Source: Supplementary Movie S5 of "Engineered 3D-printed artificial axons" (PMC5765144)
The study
The authors 3D-print arrays of thin, soft polymer fibres as stand-ins for nerve axons, seed them with rat oligodendrocyte precursor cells, and examine how the cells respond to fibre stiffness, diameter and surface coating.

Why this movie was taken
It is one of two live recordings (S4 and S5) made under the same stated conditions, to follow oligodendrocyte-lineage cells on the fibres over time instead of in fixed samples. The fibres are pHEMA hydrogel ("high-E" ink, about 333 kPa), 10 µm in diameter, coated with poly-D-lysine; day 3 in culture, 37 °C, 5% CO2. Green is MBP-GFP fluorescence (myelin basic protein; GFP expression induced with a virus construct). Red is the phase contrast channel shown in pseudo-colour to display the fibres; it is not a specific stain, so other objects with contrast may also look red. Single panel, 40x; stated as 3 h of time lapse, one frame every 3 min. No clock or scale bar in the frames supplied.

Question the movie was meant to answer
What do the MBP-GFP-expressing cells and their green signal do relative to the artificial axons over a few hours?

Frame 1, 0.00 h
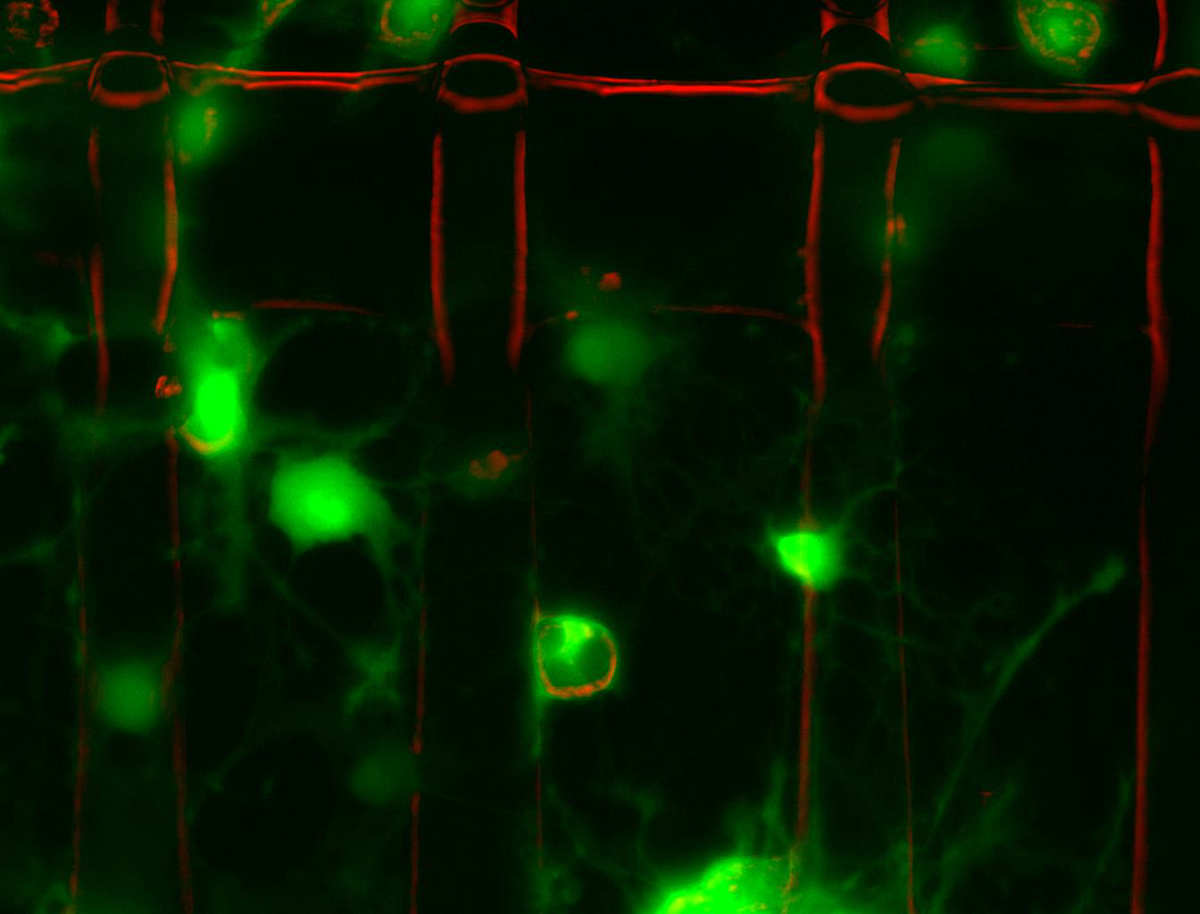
These are oligodendrocyte-lineage cells facing the geometry of an axon without its biology: soft pHEMA fibres that offer shape, compliance and an adhesive poly-D-lysine surface, but no neuronal ligands or electrical activity. In the brain, precursors extend many motile processes, test axons, and as they differentiate switch on myelin genes including MBP. MBP, partly translated locally from transported mRNA, helps compact membrane layers once a process has wrapped (PMC3784684). The recording asks how cells already expressing MBP-GFP deploy their processes on the fibres over hours. The signal marks expressing cells and their extensions; by itself it does not show compact myelin.

At day 3 the expressing cells have already attached and branched. Paired lines are probably the two edges of one 10 µm fibre, since somata are about that wide. One compact soma sits at a fibre edge and radiates fine, branched processes across that fibre's face to its other edge, while a large cell at the lower edge sends extensions up along and beside the same fibre. A broad, polygonal cell spans the gap between fibres, and a long process ends in a swollen tip, possibly a growth-cone-like ending. A rounded cell against another fibre has dim compartments enclosed by a bright rim, perhaps vacuoles and a sign of stress. Signal runs along short fibre stretches, including a strand below the rounded cell, but ensheathment cannot be judged from this single plane, where several somata are out of focus.

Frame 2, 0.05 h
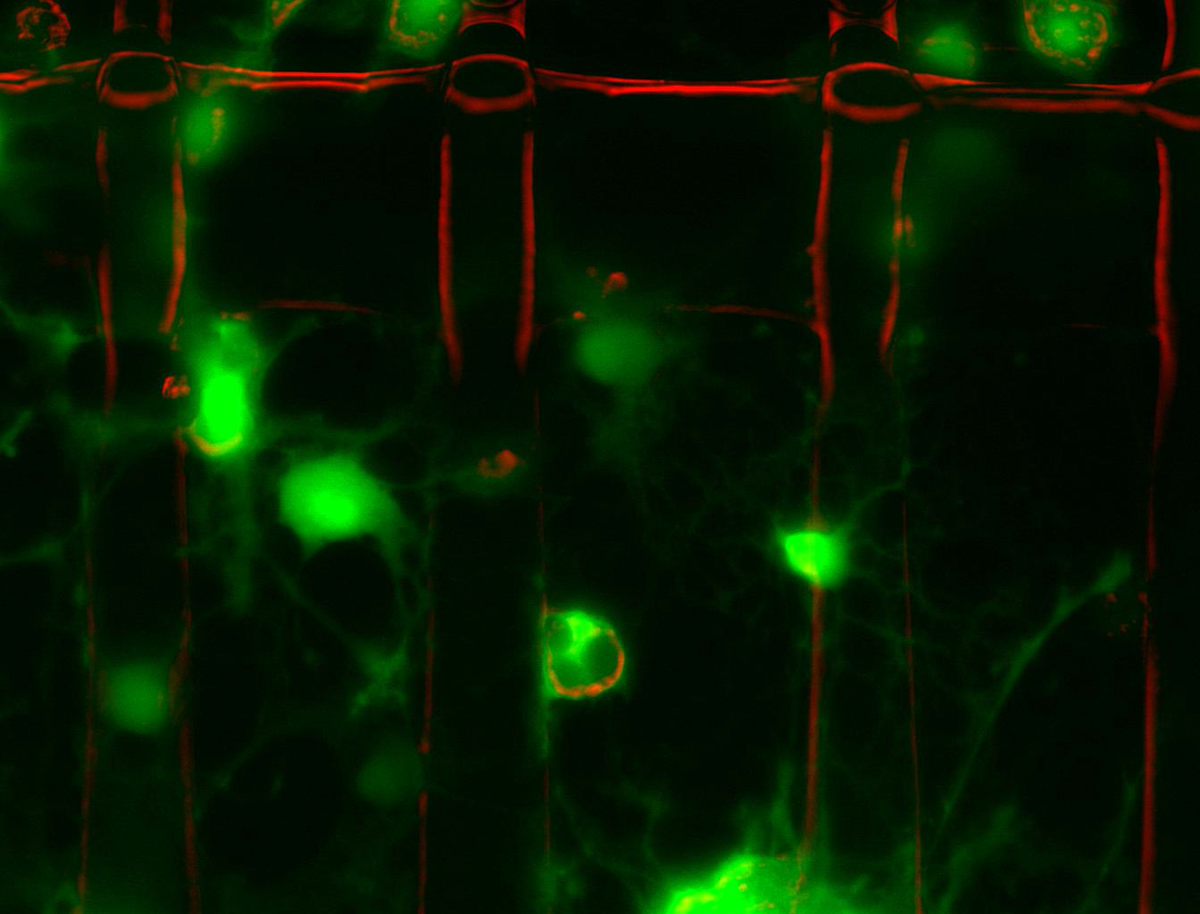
Over these three minutes the cells largely hold their positions. Somata and fibres shift together, so this is field drift and not migration. The compact cell stays seated on its fibre with its fine branches still spread toward the neighbour, and the broad cell keeps its bridges across the gap. That stability fits established adhesion to the poly-D-lysine surface; fine process tips may still be exploring, but the dim, defocused branches do not let me resolve it.

The clearest change is inside the rounded cell, where the GFP-rich strand now reaches further down between a smaller and a larger dim compartment. Cytoplasm is probably being redistributed around fluid-filled vacuoles, although a slight focus change could also expose the strand. The rim stays closed and GFP is retained, so the cell has not visibly ruptured. No new MBP-GFP signal spreads along a fibre, as expected for so short an interval.

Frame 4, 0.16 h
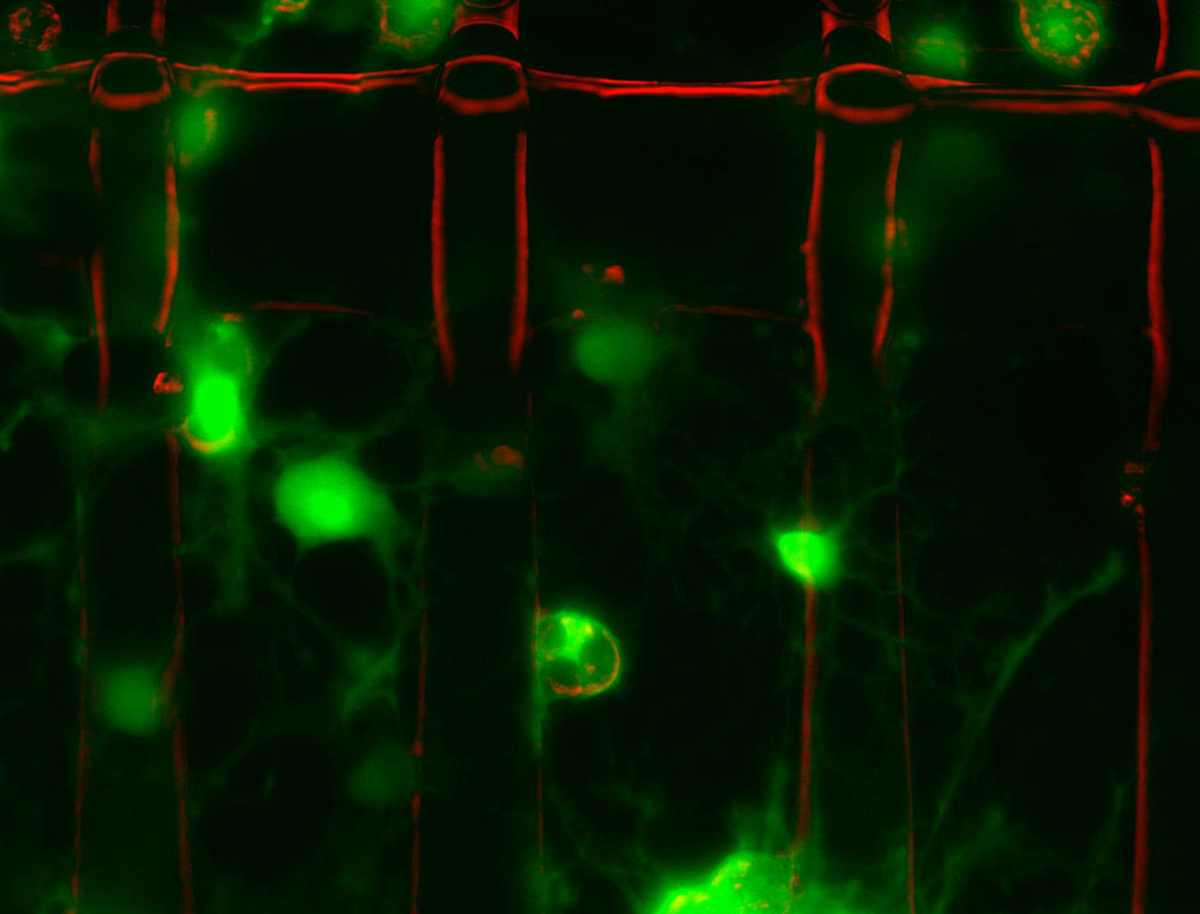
The rounded cell keeps remodelling its interior while the other MBP-GFP cells stay in place. Its GFP-rich strand has thickened and now forks, dividing the dim space into what look like three compartments. Stepwise change over successive frames favours moving cytoplasm between vacuoles over focus alone. The outline stays closed and bright, so the cell is stressed at most, not lysed.

The compact cell keeps its branches spread from one edge of its fibre across the fibre's own surface, the geometry early wrapping would need, though no sheath is visible.

Along the rightmost fibre edge, a GFP-negative granular cluster moves roughly 15 µm in six minutes, much faster than the neighbouring cells. It may be a motile unlabelled cell or loose debris. The swollen process tip nearby holds its position, with no clear advance onto the fibre.

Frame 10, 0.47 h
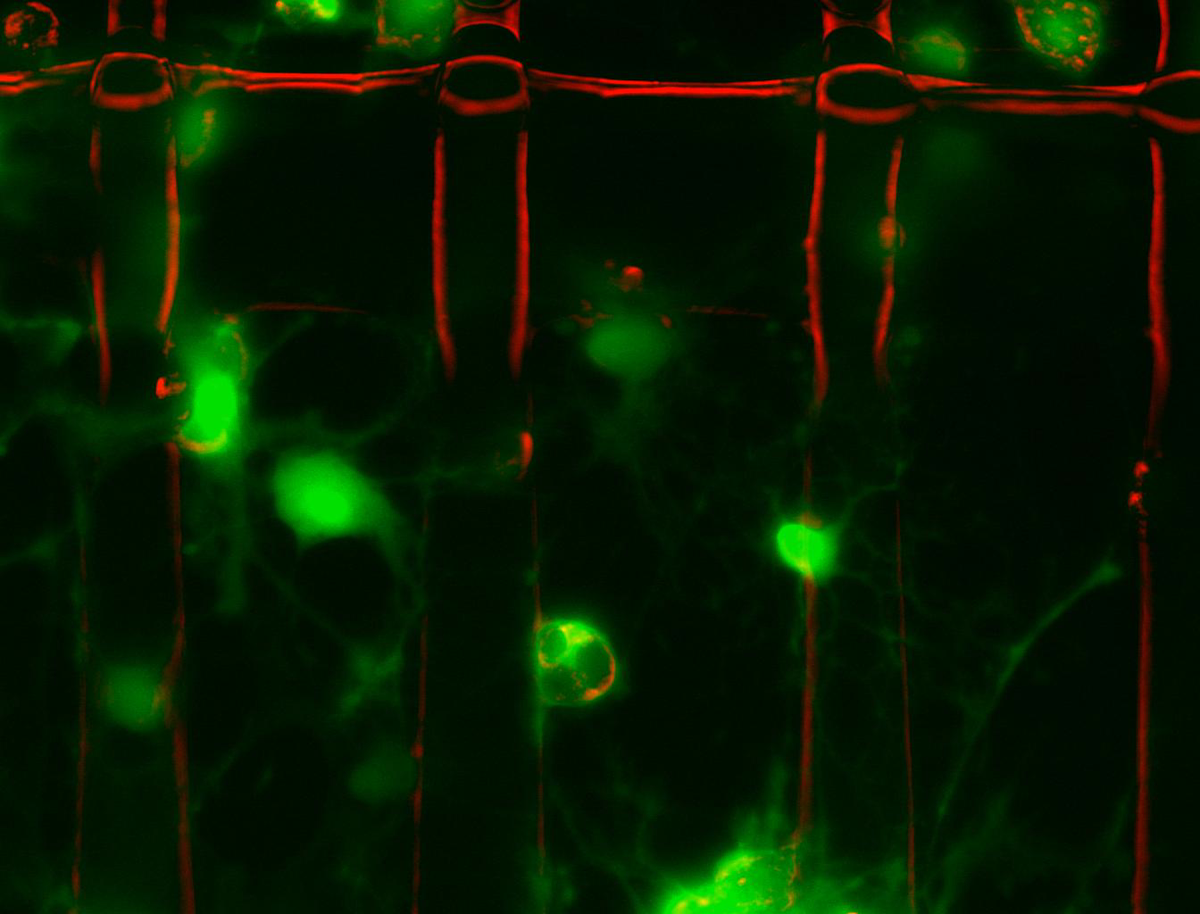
The MBP-GFP cells remain anchored, but the contact they share with the middle fibre is being remodelled. A granular body, seen by phase contrast at the end of a faint process from the broad polygonal cell, moves a few micrometres across the fibre, reaches its edge by about 0.3 h, then narrows and lengthens along it. This could be a process ending that meets the fibre's curved side and aligns with its axis. It could equally be an unlabelled cell or debris being pulled along, and no GFP sheath follows it.

The rounded cell keeps reorganising. A small vacuole by the fibre is now sharply outlined, the larger one persists, and GFP partly fills the former lower compartment. The cell remains closed.

The dim cell between fibres shifts about 2 µm together with its granules while the fibres stay put, so it is probably moving or being tugged. The cluster on the rightmost fibre has nearly stopped, so its earlier fast movement was brief, and the swollen tip still does not advance.

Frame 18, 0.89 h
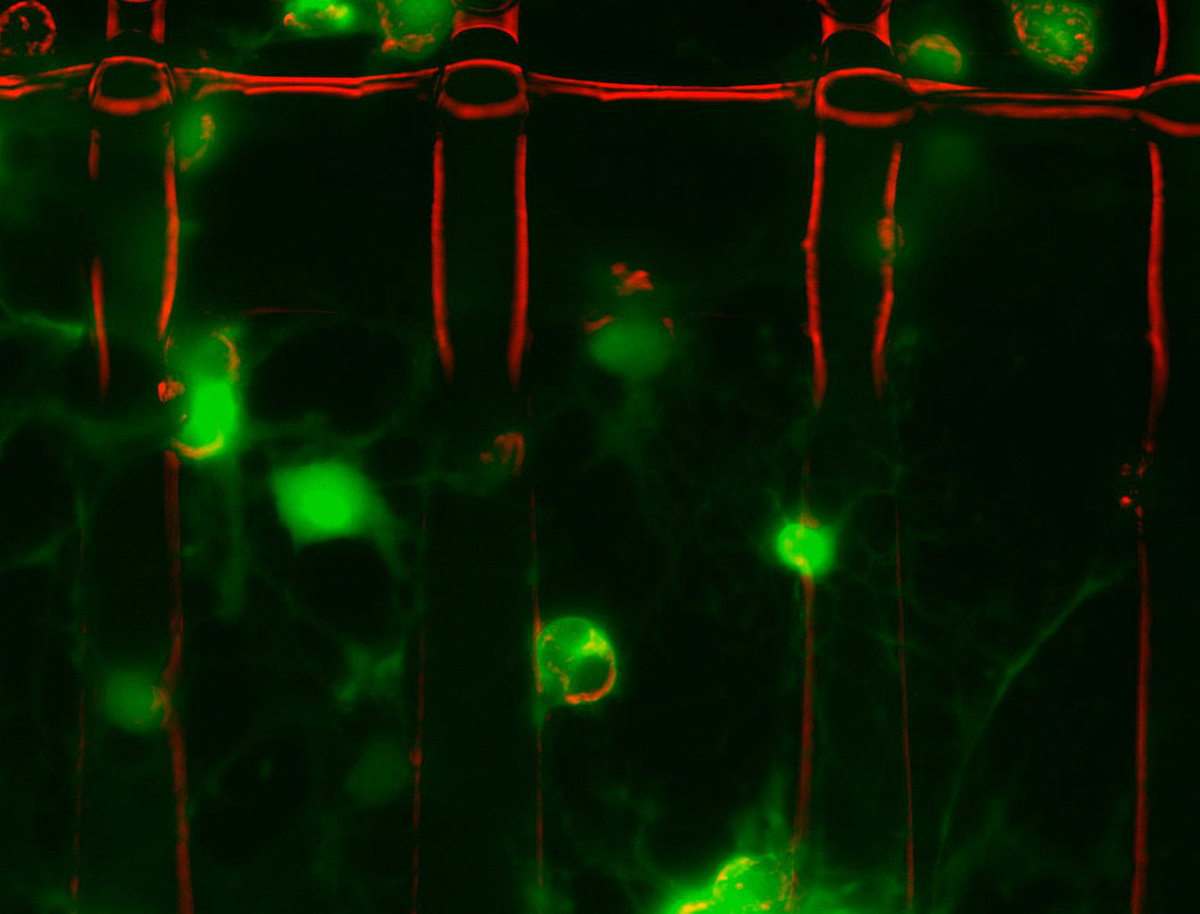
MBP-GFP cells are drawing in their fibre-side extensions and not committing them. The compact cell's soma shrinks by about a tenth as it rounds, and its main branch across the fibre thins and dims, though it still reaches the far edge. The GFP strand running along the fibre below the rounded cell shortens, losing most of its signal a few micrometres from the cell by about 0.7 h. Retraction of tentative contacts would explain this; neighbouring bridges from the polygonal cell stay as distinct, which argues against a general loss of signal.

On the middle fibre, the granular body that had lengthened along the edge broadens by about 0.6 h, curls into a hook and draws back 1–2 µm onto the fibre face, still beside the faint GFP-positive process. Its alignment with the fibre axis was therefore transient. Cycles of extension and withdrawal are typical of oligodendroglial processes on neurites (PMC3267745), although the body could still be attached debris.

The rounded cell's small vacuole loses its sharp outline and GFP-rich cytoplasm occupies more of the interior, while one large compartment persists. Its vacuoles are probably shrinking, fusing or moving out of focus, and its border remains closed. Near the rightmost fibre, the long process's swollen tip has thinned without clearly advancing. No MBP-GFP sheath spreads along a fibre.

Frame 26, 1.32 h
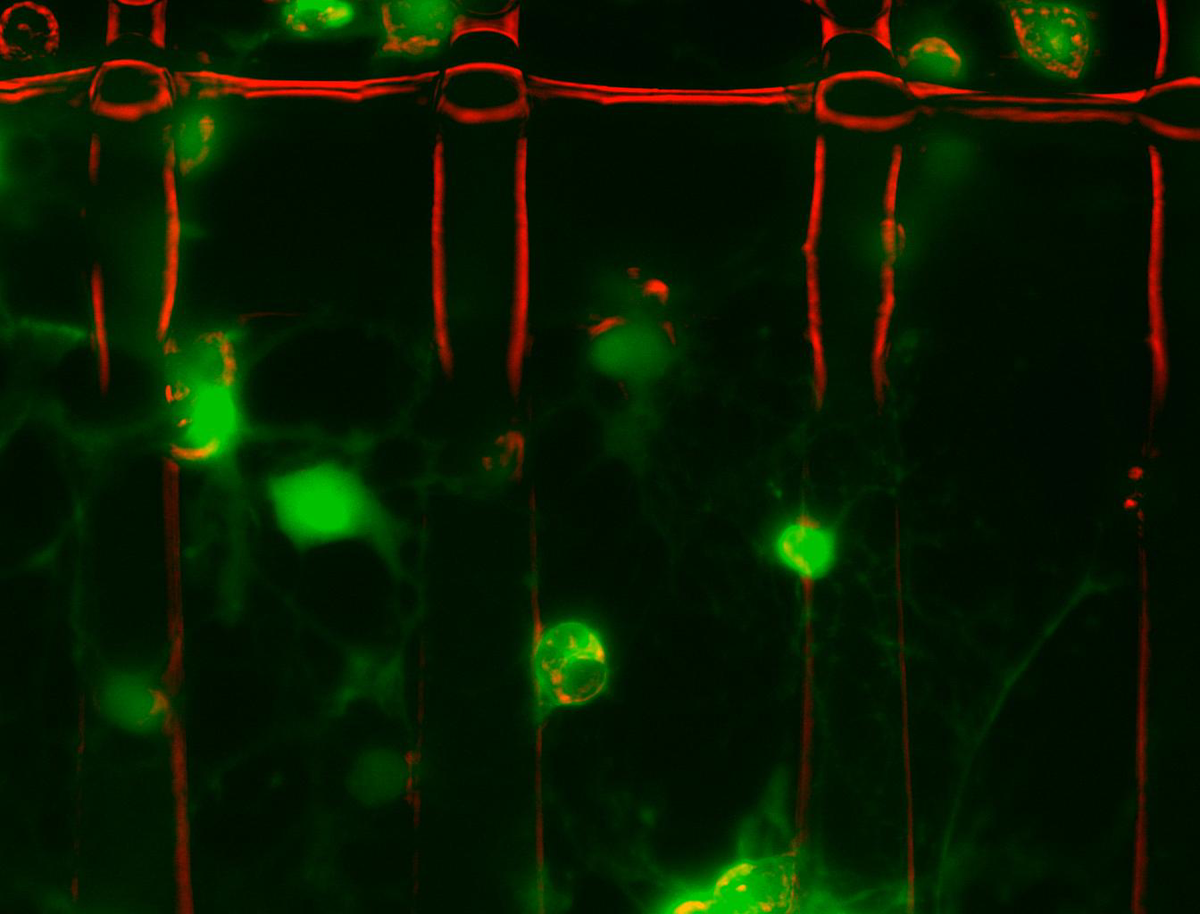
The compact cell is losing its arbor. Its main branch to the far edge of the fibre fades and becomes discontinuous, and by 1.32 h a row of GFP-positive puncta lies where fine branches had crossed the fibre. Bridges of the polygonal cell persist, so this is more likely local withdrawal or fragmentation than a shift in focus. A second fibre-side process near the rightmost fibre also fades to about half its signal.

The rounded cell contracts while its vacuolar system continues to reorganise. Its large compartment keeps an open, bright-edged outline until about 1.26 h, then becomes a smaller, rounder body with hazy GFP across it, as the cell's outline narrows by about 1 µm. Fluid loss from the vacuole is a plausible cause, although cytoplasm overlying it or a slight focus change could also add the haze. The closed border and retained GFP argue against lysis.

Beside a dim cell at the middle fibre, a small phase-contrast granule becomes a short cluster along the fibre edge, perhaps a new contact or attached debris. The hooked body keeps flexing near the fibre's other edge without travelling along it. The long process near the rightmost fibre does not advance, and no MBP-GFP sheath forms.

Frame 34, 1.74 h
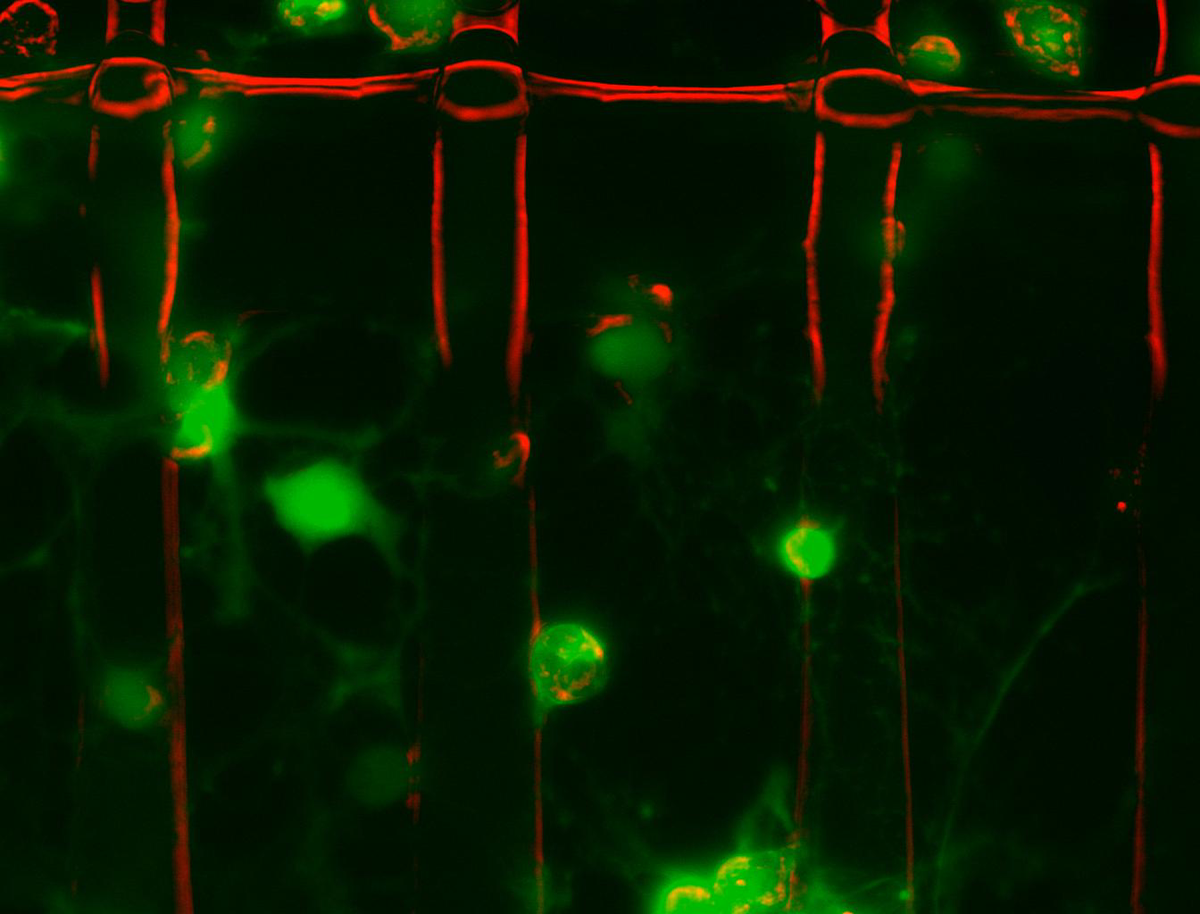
The cell pair at the leftmost fibre is changing shape while staying attached. The dim, weakly GFP-positive body above the bright soma starts with an incomplete margin and scattered granules along the fibre edge. By about 1.53 h its upper margin arches across to that edge, and by 1.74 h it is a compact, rounded profile. It could be a second cell losing spread contacts or a lobe of the bright cell rounding up. Cortical actomyosin tension could drive either, though this movie does not show it. The bright soma's thin bridges persist, so general detachment is unlikely.

Rounding occurs elsewhere too. The large lower cell gains a second bright, rounded lobe beside its first, possibly a neighbouring cell coming into view, and the compact cell keeps only short stubs around a rounder soma.

In the rounded cell, the large compartment loses its clear outline early in the interval, and GFP and granules now cross the interior, although paler domains remain. Partial vacuole emptying or overlying cytoplasm could explain this. The cell's width scarcely changes, so the slight contraction noted earlier has not continued.

The hooked body still flexes at the middle fibre's edge without advancing. No MBP-GFP sheath lengthens along any fibre, so local remodelling continues without visible wrapping.

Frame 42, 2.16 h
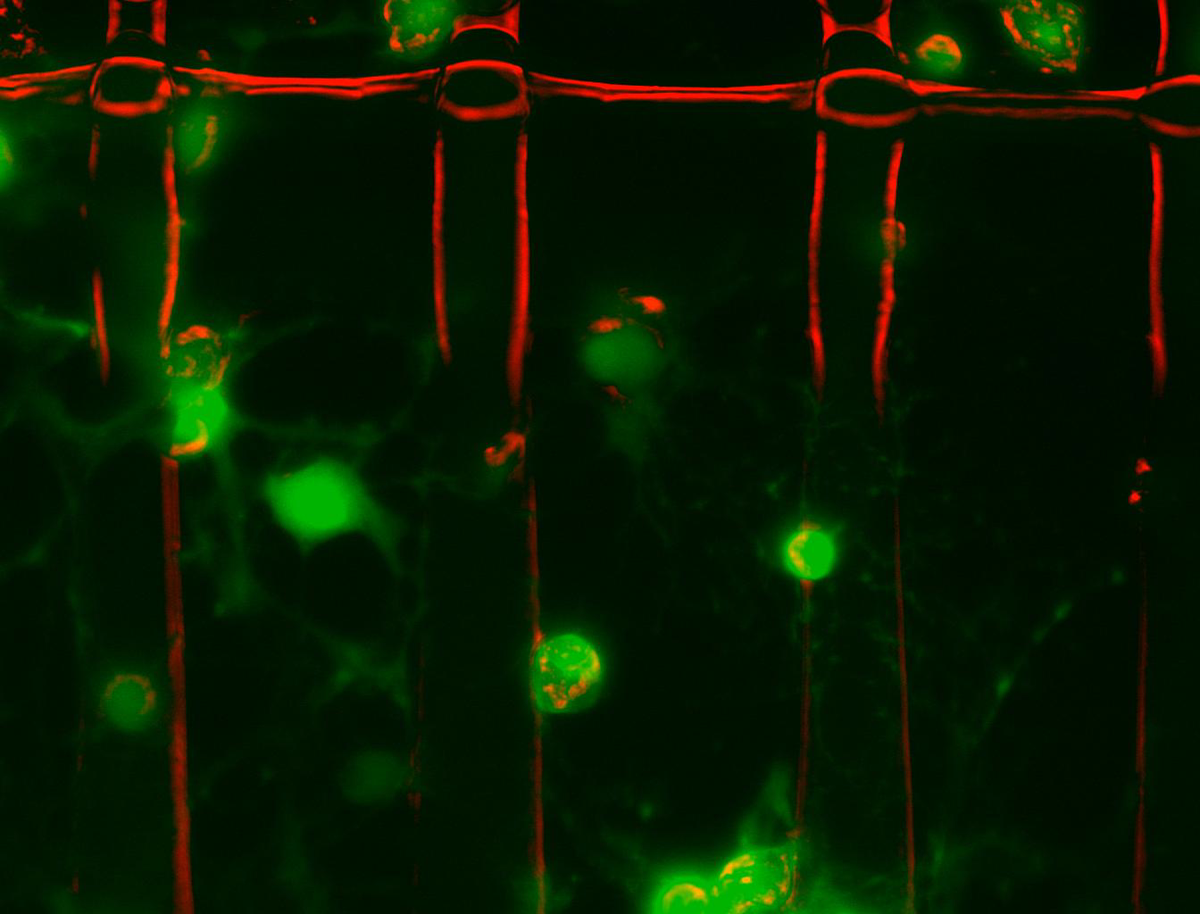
The long GFP-positive process near the rightmost fibre is breaking down from its far end. Its tip beads by about 1.9 h while the shaft stays nearly continuous until 2.11 h; by 2.16 h the shaft breaks up into bright swellings joined by very faint segments. Such beading suggests local swelling or cytoskeletal failure, perhaps from stress or calcium entry, although a change in tension could also pearl a thin process. Whether the membrane has severed is unresolved, and this single plane could miss connecting segments. The process was not stably engaging the fibre, despite its earlier persistence.

Other cells fail at nearly the same time. A bright cell above the cross-fibre disappears between 1.95 and 2.00 h, by detachment, lysis or exit from view, and an unlabelled round cell near the same cross-fibre loses its continuous outline between 2.05 and 2.11 h. The clustering hints at a shared stress but does not show one. The dim cell beside the leftmost fibre gains a granular ring by 2.11 h, probably through rounding, vacuolation or a shift in focus.

The rounded cell narrows slightly, so its contraction has resumed modestly, while its border stays closed. Thin bridges in the polygonal network persist, and no MBP-GFP sheath extends along a fibre.

